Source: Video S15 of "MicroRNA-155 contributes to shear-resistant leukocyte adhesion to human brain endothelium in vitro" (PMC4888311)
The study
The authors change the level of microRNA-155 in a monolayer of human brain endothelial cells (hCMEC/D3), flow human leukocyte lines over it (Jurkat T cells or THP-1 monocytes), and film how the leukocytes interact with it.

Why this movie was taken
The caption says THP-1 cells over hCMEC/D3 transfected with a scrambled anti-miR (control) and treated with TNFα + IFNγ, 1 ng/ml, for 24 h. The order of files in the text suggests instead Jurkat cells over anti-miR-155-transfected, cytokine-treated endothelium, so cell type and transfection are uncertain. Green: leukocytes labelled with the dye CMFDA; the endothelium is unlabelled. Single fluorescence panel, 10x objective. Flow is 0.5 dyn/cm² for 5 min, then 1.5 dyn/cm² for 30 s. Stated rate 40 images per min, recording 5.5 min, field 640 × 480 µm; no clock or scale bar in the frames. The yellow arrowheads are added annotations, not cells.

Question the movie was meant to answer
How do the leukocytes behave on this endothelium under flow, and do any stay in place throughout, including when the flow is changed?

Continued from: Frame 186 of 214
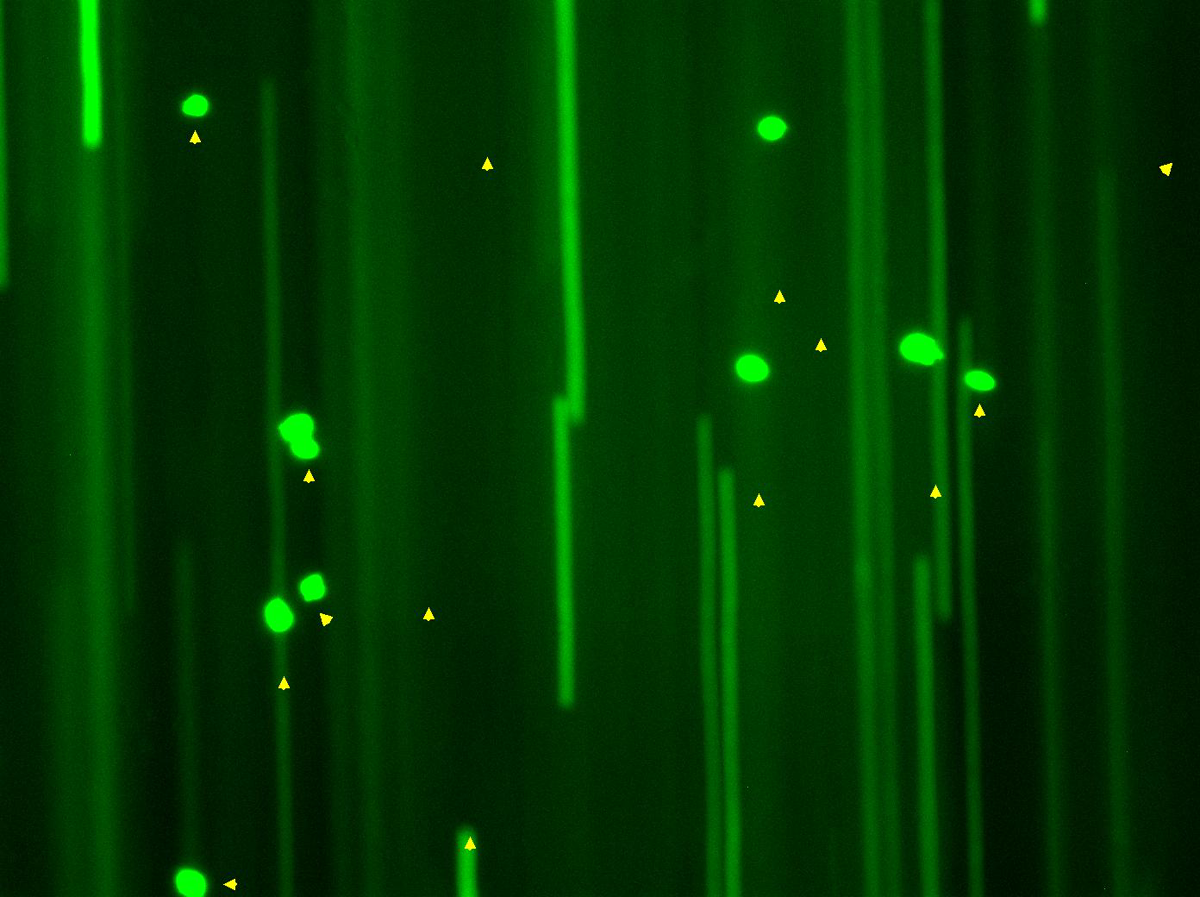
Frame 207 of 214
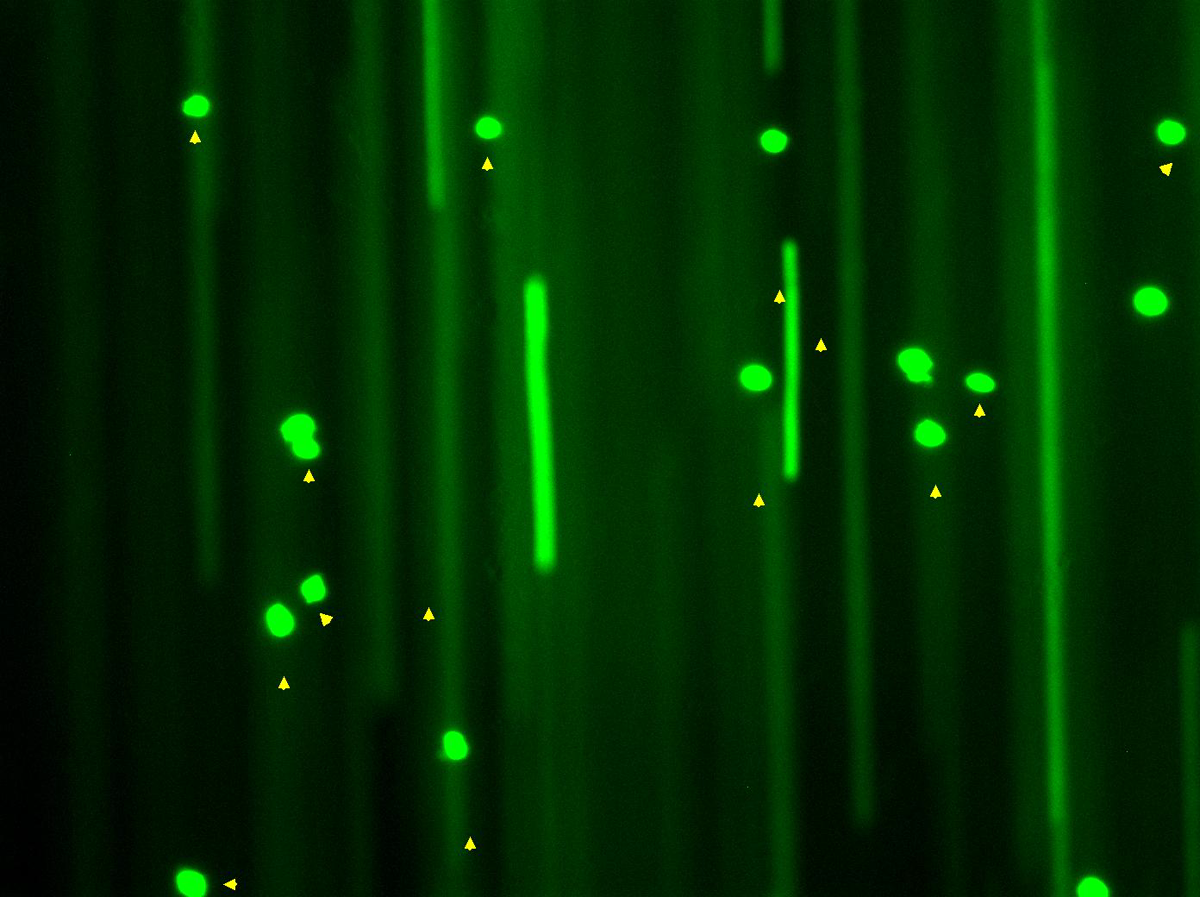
The endothelium is now capturing leukocytes faster than it loses them. Over about 32 s at the stated rate, all ten held cells stay and six compact cells join them. Two of the six appeared only in the last 5 s or so, so their arrest is unproven. Around their arrival several near-surface tracks are unusually short, about 30–80 µm, so a brief lull in flow may have helped them bind.

One newcomer shows rolling in steps before arrest. It travels about 40 µm in 7.5 s, nearly stalls, jumps 39 µm in 1.5 s, then slows from about 7 µm/s to below 1 µm/s and holds for roughly 9 s. It probably lost one set of bonds and gained another, until integrins such as VLA-4 added bonds faster than drag broke them. Three others hold for about 22–25 s with no more than 5 µm of slip. Two earlier cells slip 5–7 µm before holding, and the bulky body creeps about 8 µm while its point swings downstream, so arrest still allows slipping and turning.

By the stated schedule shear should have risen about now, but near-surface tracks are no longer than before, so the test is not evident. My guess about the arrowheads needs refining: several lie downstream of held cells and may mark where they end up.

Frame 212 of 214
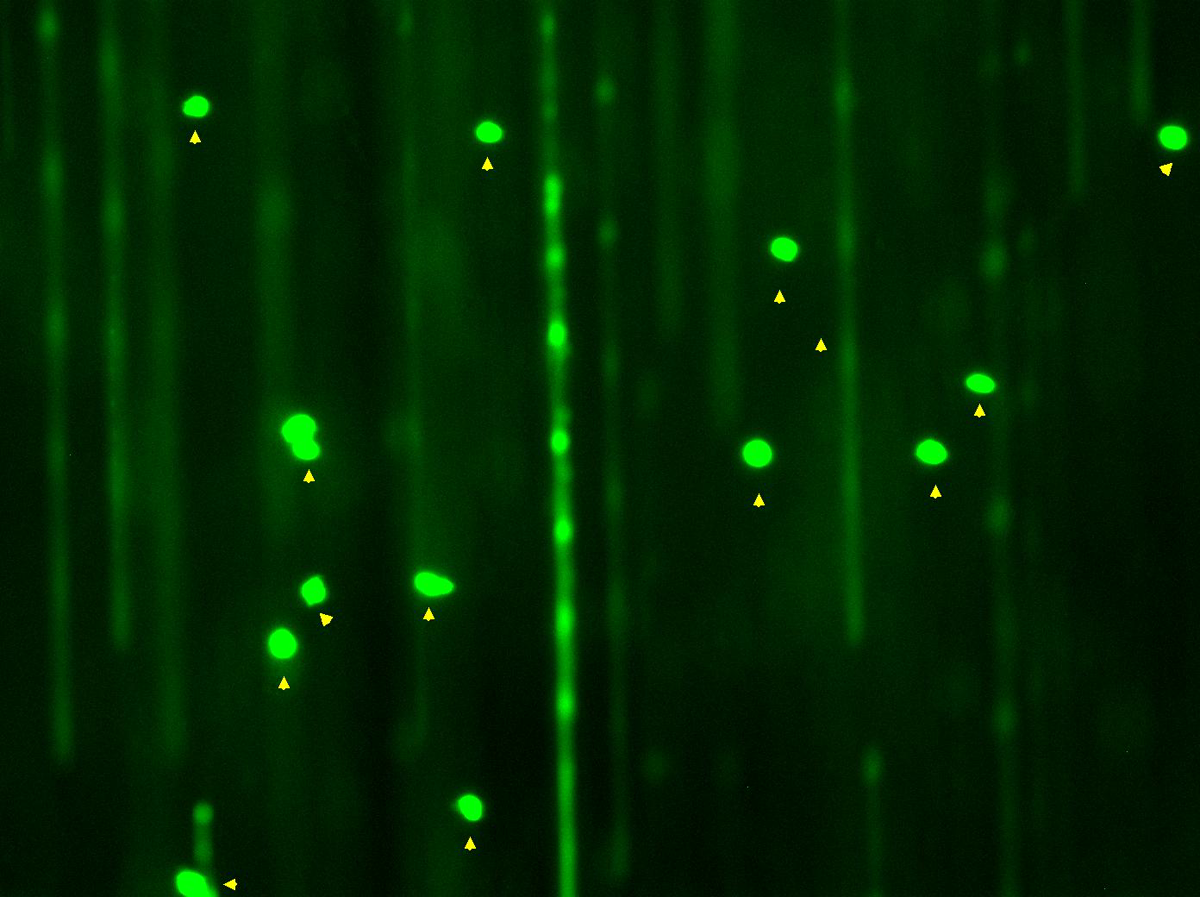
The leukocytes' bonds are jolted by a disturbance of the flow, probably as the pump is changed for the planned threefold rise in shear. Most hold. In the latest interval, about 1.5 s at the stated rate, several passing cells leave beaded tracks, one across the whole field, as expected if the flow is pulsing; the first beads appear at the downstream ends of a few tracks one frame earlier. Companion recordings of this assay show the same beading at nearly the same frame. In two of them, tracks of ordinary length return before long, faint ones take over. This may therefore be a transient, and sustained higher shear is not yet shown.

Three captured bodies disappear: the bulky one, the cell at the downstream edge, and one that had already begun creeping at roughly 6–9 µm/s. Three others move about 30–60 µm downstream yet remain in the field, so they probably lost some bonds and formed new ones, perhaps VLA-4 with VCAM-1. A lobed newcomer, perhaps a doublet, had stopped only seconds earlier and slips about 22 µm; two more single cells slip about 10 µm. The touching pair and several single cells barely shift, probably because more integrin bonds share the drag.

Displaced cells now sit just upstream of previously empty arrowheads, supporting the idea that these mark final positions. Whether they stay there needs more time.

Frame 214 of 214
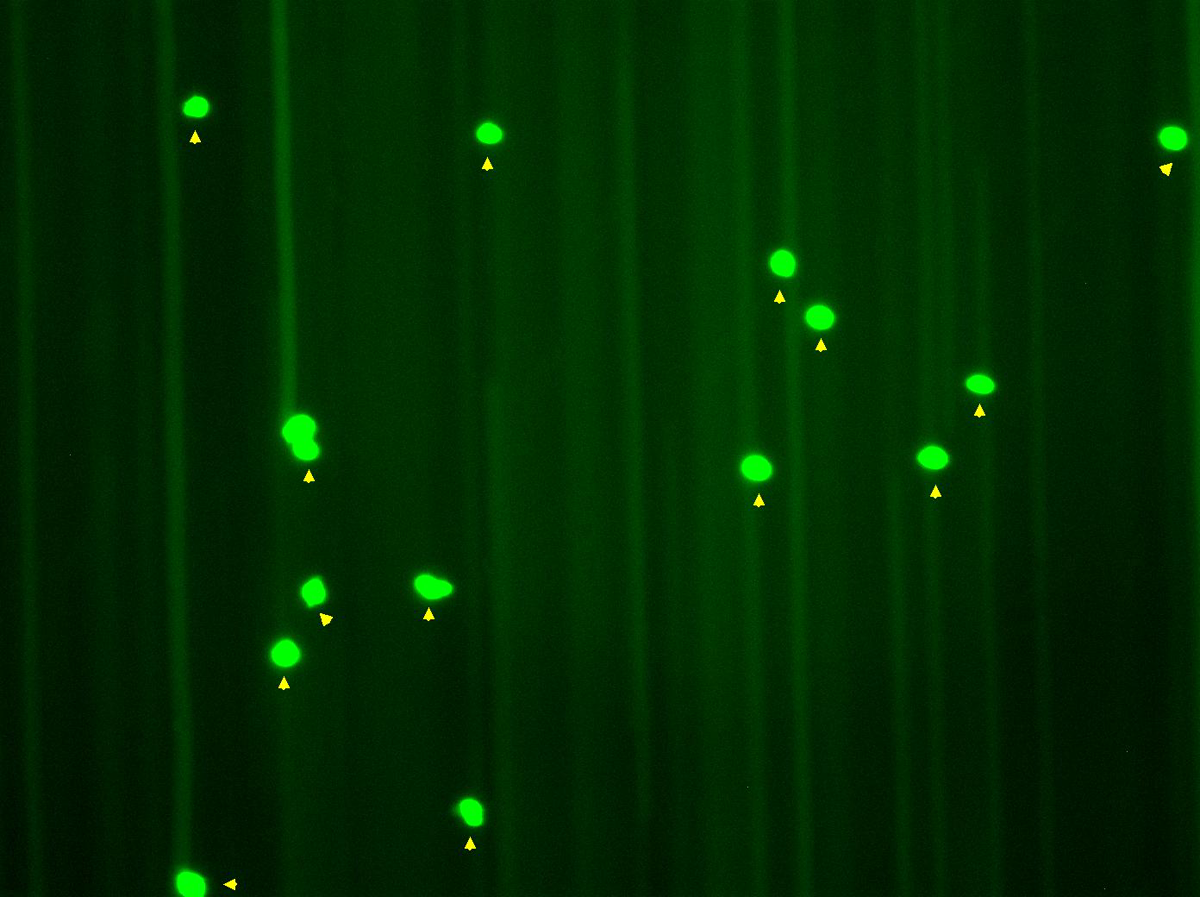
The endothelium keeps every leukocyte it held 3 s ago (at the stated rate) and stops one more, but several bonds yield. The newcomer first leaves a track of about 90 µm ending in a bright knot. It then sits roughly 30 µm downstream as a compact cell, so it braked sharply, though its arrest is unproven.

The captured cells first hold still for about 1.5 s while tracks of finite length return. In the last 1.5 s, three cells slip about 5–8 µm and three others about 2–3 µm. Two change outline as they go, as expected of rolling. The touching pair and several others barely move, probably because more integrin bonds share their drag.

This shared slip coincides with faint tracks that now mostly cross the whole field, the first convincing sign of sustained higher shear; two companion recordings end in the same way. The real test therefore lasts only about 1.5 s here, and the larger losses and shifts came with the pulsing flow just before.

Every arrowhead now has a leukocyte beside it, confirming that they mark final positions. None was there throughout, and none clearly spreads. Without a comparison monolayer, this cannot be credited to miR-155.

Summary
The system models leukocyte capture at inflamed blood–brain barrier endothelium. Passing cells form brief bonds, slow down, and arrest if their bonds outlast the drag. The molecules are unlabelled, but selectins, VLA-4/VCAM-1 and LFA-1/ICAM-1 are known to do this elsewhere; on other human brain endothelium, both integrin families had to be blocked to stop T-cell arrest under flow (PMC10204262).

The opening image, with about thirty compact leukocytes, is probably a stray frame. At the stated rate, the endothelium is then empty for about 1.4 min, crossed only by a few lone cells, before the leukocyte stream arrives. Cells streamed past uncaptured until about 3.2 min. The first leukocyte arrested near 3.3 min, and five were held by 4.2 min. Others rolled at roughly 1–30 µm/s, some in steps, paused or left; one probably travelled 150 µm in 1.5 s between two stops. Two cells arrived already touching. By 5.2 min about sixteen bodies were held.

Near 5.3 min, beaded tracks point to a jolt of pulsing flow as the pump changed. Three bodies disappeared, others slid and stopped again, and several barely moved. Long, faint tracks fitting sustained higher shear appear only in the last frame, with slips of a few micrometres. The movie ended with about fourteen bodies, some doublets, each beside an arrowhead. None clearly spread or crossed the endothelium.

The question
The movie answers this partly. Most leukocytes flow past, while a minority roll, pause, detach or arrest. None stays throughout the recording: after the opening image no cell is held for more than three minutes, and that image's cells do not match later positions.

Several do stay from capture to the end. Between frames 170 and 214, about 66 s, at least three single cells move only about 1–3 µm. The touching pair also keeps its place from frame 179. These cells resisted both the jolt and the final frame's faster flow, while others slipped or disappeared.

The flow change is inferred from the tracks, helped by companion recordings that show the same beading at nearly the same point. Only about 1.5 s of apparent sustained higher shear is visible, so firm adhesion is hardly tested. Uncertain cell identity and no comparison monolayer in this movie prevent any conclusion about miR-155.

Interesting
First, neighbouring leukocytes resisted flow differently. Of two nearly touching cells, the smaller moved about 2 µm while the larger moved about 21 µm between frames 185 and 214, half of it during the jolt. Larger cells may feel more drag, or local adhesion molecules may differ. The movement is clear; the cause is a guess. Measure cell size and slip in many cells, with VCAM-1 and ICAM-1 imaged live.

Second, leukocytes displaced by the jolt seemed to be caught again 30–60 µm downstream. Their bonds may re-form quickly, perhaps because integrins are already active, or the flow may simply have dropped again. I am moderately sure of identity, which was followed across 1.5 s gaps. Image faster, record the flow, and block VLA-4 or LFA-1 separately.

Third, one pair of touching leukocytes arrived together and held through the jolt. Contact may shelter cells or add bonds, but another bulky body, perhaps also a doublet, was swept away, and a cell that struck the pair left within 1.5 s, so the benefit is uncertain. Compare single cells and doublets in stepped shear, with PSGL-1 or L-selectin blocked.

